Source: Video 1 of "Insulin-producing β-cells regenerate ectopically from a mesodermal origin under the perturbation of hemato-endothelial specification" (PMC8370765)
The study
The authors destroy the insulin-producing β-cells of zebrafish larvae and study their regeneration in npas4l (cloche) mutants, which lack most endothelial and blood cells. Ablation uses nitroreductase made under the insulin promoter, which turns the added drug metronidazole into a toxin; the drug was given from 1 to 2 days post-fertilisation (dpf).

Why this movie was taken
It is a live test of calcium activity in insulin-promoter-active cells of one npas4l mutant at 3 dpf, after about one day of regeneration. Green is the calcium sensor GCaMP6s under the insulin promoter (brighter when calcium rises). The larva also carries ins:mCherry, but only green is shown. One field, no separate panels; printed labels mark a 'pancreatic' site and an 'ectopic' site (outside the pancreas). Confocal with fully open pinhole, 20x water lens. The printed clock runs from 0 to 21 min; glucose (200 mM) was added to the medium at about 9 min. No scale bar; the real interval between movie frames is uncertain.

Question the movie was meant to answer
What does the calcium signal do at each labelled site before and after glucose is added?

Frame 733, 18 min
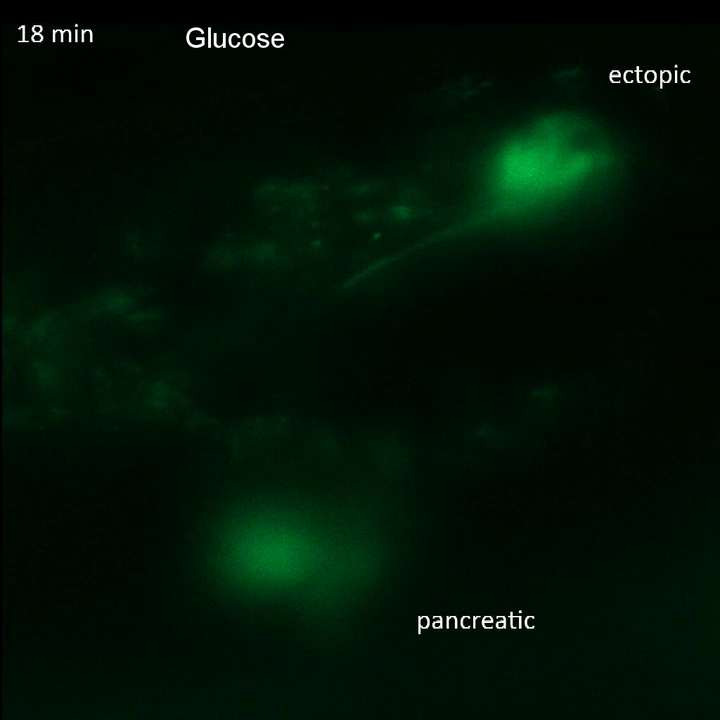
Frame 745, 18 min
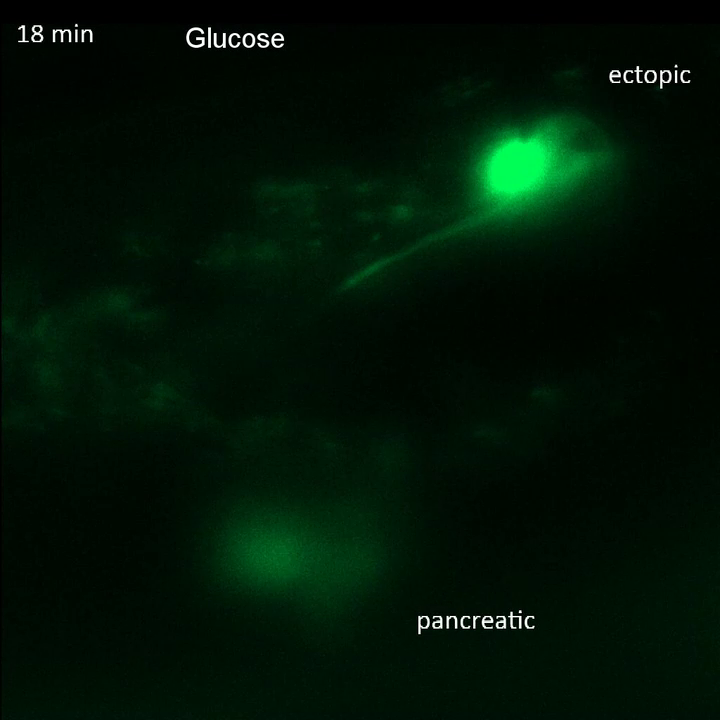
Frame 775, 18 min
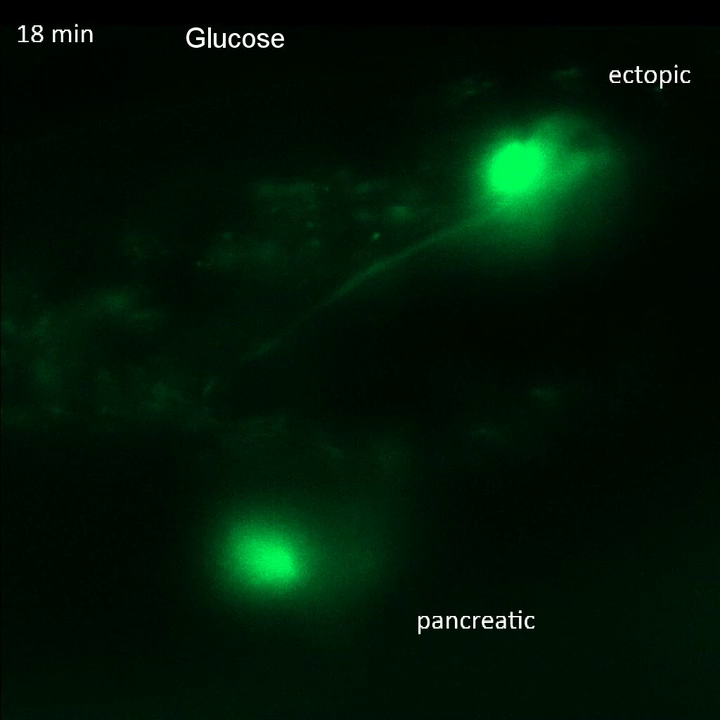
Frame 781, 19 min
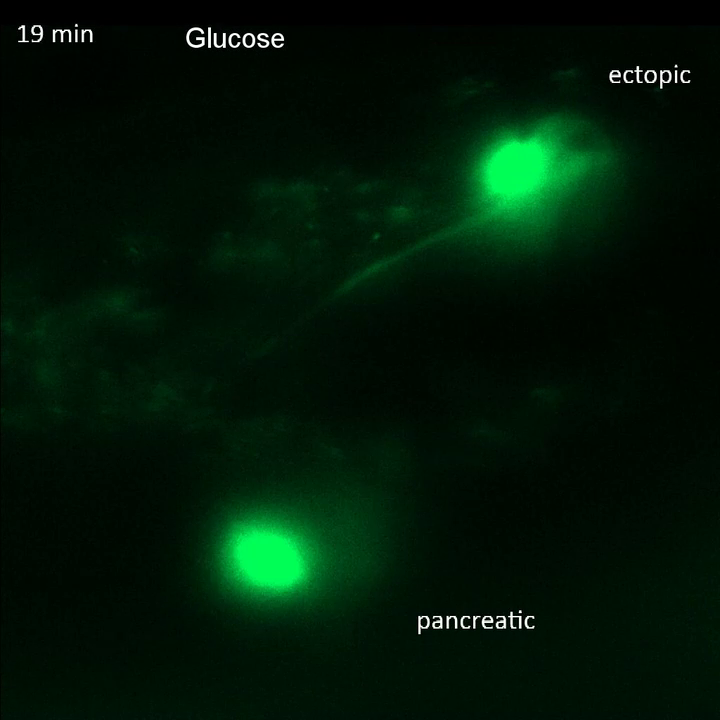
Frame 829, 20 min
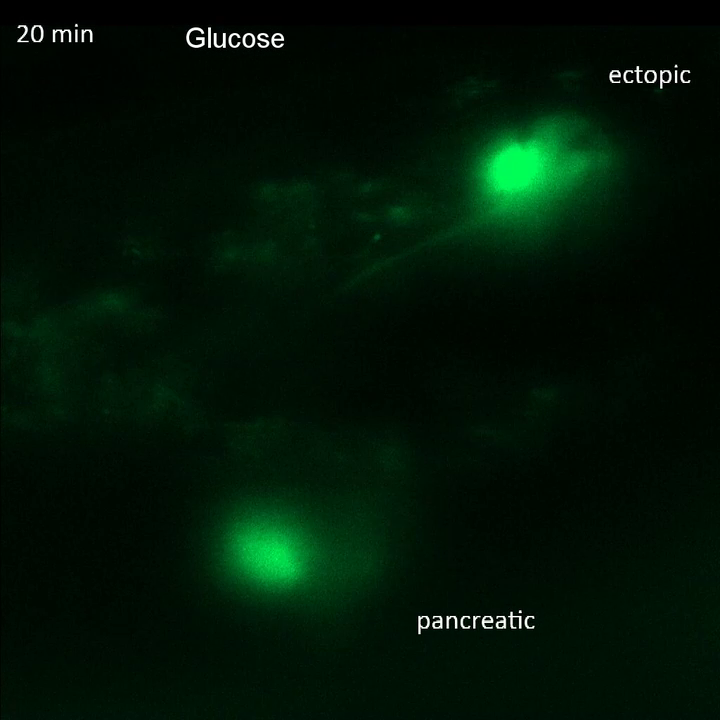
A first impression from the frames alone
The ectopic group looks like a small ganglion: clustered bodies sending processes along one shared path. Seen: the ectopic bodies form a teardrop whose tapered end continues as a thin line several cell bodies long. The line lights up with the central cell (about 733-762). A closely parallel line lights up with a different body near the tapered end (877). Both leave by the same exit and can be followed to about the same place, and around 775 faint segments continue toward the flecks. Known: most filopodia of early zebrafish β-cells are short (PMC5818004), whereas ganglion neurons have clustered bodies and bundled axons. Inference: some insulin-promoter-active ectopic cells may be neurons or neuron-like, through transgene misexpression, mixed fate or conversion in place. If so, their calcium rises should not be read as β-cell function without an identity test. β-like cells stretched along an existing nerve or tissue plane would also fit.

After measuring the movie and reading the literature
Misplaced insulin-reporter cells have long arms
In one fish larva lacking most blood and vessel cells, at least two insulin-reporter cells outside the pancreas send long thin arms along one shared track; the paper shows the tail but never discusses it, and nothing tested here shows that the cells are neurons.

No neuronal marker, lineage trace or insulin stain exists for the larva in this movie, so its cells cannot be identified here. What follows concerns one group in one animal.

Beta-cells are usually compact and touch their neighbours through short filopodia. In this npas4l mutant the insulin-reporter group outside the pancreas tapers into long thin arms. Of six separate calcium events in the group, two lit a long line. Line A appears at frames 735-741 with the central cell, 66 baseline standard deviations above baseline; line C appears at 873-879 with another body. C lies 3.3-3.8 pixels to one side of A in every acquisition, while drift is at most 0.4 pixel. They are therefore two lines that end near the same place. The paper's two-colour figure shows a tail filled with ins:mCherry before and after glucose, so scattered green light cannot be the whole cause.

Not every body does this. A strong event at 585 lit no line, although one eight standard deviations high was expected. 'Small ganglion' is too broad.

The faint stretch beyond, near 775, is unresolved. It follows a blurred third body without delay (correlation 0.82), but line A delayed by four acquisitions fits as well (0.81), and the stretch fades before either source. A third arm, a delayed signal and a change in focal depth all remain possible. By an eye-made calibration, A and C are about 31 µm long and the far end is at about 61 µm. The nearest paper opened gives most early zebrafish β-cell filopodia as under 9 µm, while noting long extensions in secondary islet cells. What is left as new is two such arms on one track at a mesoderm-derived ectopic site.

Are they neurons? In other larvae of the paper, ectopic insulin cells are 98.9% mesodermal, are absent from control siblings and are not seen in the one unablated mutant panel shown. A misexpressing crest ganglion is thus unlikely (about 0.05). A mixed endocrine-neuronal state is not excluded (about 0.17), because most markers used are shared with neurons and pdx1 is low.

I favour endocrine-like cells stretched along a nerve or mesodermal strand (about 0.6). Support is indirect: one panel with mnx1:GFP fibres beside insulin-positive cells, and one insulin-positive tail meeting a lineage-traced strand in an etsrp morphant. Against it, most stained ectopic cells look round.

The deciding test is insulin, HuC/D and acetylated tubulin staining in lineage-traced ins:mCherry mutants, with mosaic labelling to assign each arm.

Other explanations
1. Mesoderm-derived cells in a mixed endocrine/neuron-like state. About 0.17. For: long, calcium-filled, bundled arms; Isl1, mnx1, pcsk1, neurod1 and ascl1b are also used by neurons (established knowledge); pdx1 is low in ectopic cells (32.8% against 72.1%). Against: insulin protein in comparable cells; neurod1 also low (17.5%); only 2 of 6 events lit a line, so 'ganglion' overstates it.

2. Neural-crest ganglion neurons misexpressing the transgene. About 0.05. For: crest-derived neurons occur near the islet and vagal innervation is intact in cloche mutants. Against: 98.9% mesodermal lineage; no ectopic insulin in the unablated npas4l panel shown (Fig. 2-supplement 1B, one representative image, insulin stain not reporter); none in control siblings in Fig. 1C.

3. Retained spindle or vessel-precursor shape. Overlaps the lead reading and cannot be separated from it (Fig. 6E'').

4. One line, scattered light or a tissue edge. About 0.03. Against: stable lateral shift, different timing, red tail at baseline.

5. Other reporter-positive endocrine types or unforeseen causes: the remainder.

Far segment only: third process, delayed signal along A, or a focus-dependent stretch of A. Undecided.

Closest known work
Nearest: PMC5818004 (passages opened). Early zebrafish β-cells: 75% of filopodia under 9 µm, 3/41 over 15 µm; secondary islet cells show 'long cytoplasmic extensions'. Same: thin processes on endocrine cells. Left as new: at an ectopic, mesoderm-derived site, two cells with about 31 µm arms on one track, filling with calcium.

PMC7546031 (passages opened): ins:GFP cells with protrusions over one cell diameter and narrow bridges in islets. No ectopic site; no shared track reported in the passages read.

PMC6697679 (passages opened): mammalian delta-cell filopodia 2-27 µm in vivo. Different cell and species.

PMC6039180 (passages opened): crest-derived neurons touch the islet then leave trailing extensions; vagal innervation intact in cloche; crest-lineage cells insulin-negative at 90 hpf. A possible track, no insulin-reporter neurons.

PMC4710661 (abstract only): galanin ganglia near the anterior gut.
PMC9007585 (abstract and one passage): β-cell calcium and innervation.

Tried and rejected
Every active body has an arm: rejected, 2 of 6 separate events lit a line and the strong 585 event did not. Single line lit by scatter: rejected by the stable lateral shift. Flash or focus shift during 741-889: flecks flat. My earlier claim of 'probably three' processes: withdrawn; a lagged signal from A fits the far segment about as well (0.81 against 0.82) and neither matches its early decline. Far segment as the end of C: rejected, silent at 879. Line active before glucose: no peak above 2.2 s.d. in acquisitions 0-57. The taper brightens from about 5 to 9-17 at 363-459, overlapping the glucose-time sample shift, so it is not read as activity. Searches for insulin-reporter neurons or a follow-up found none; abstract searches cannot exclude them.

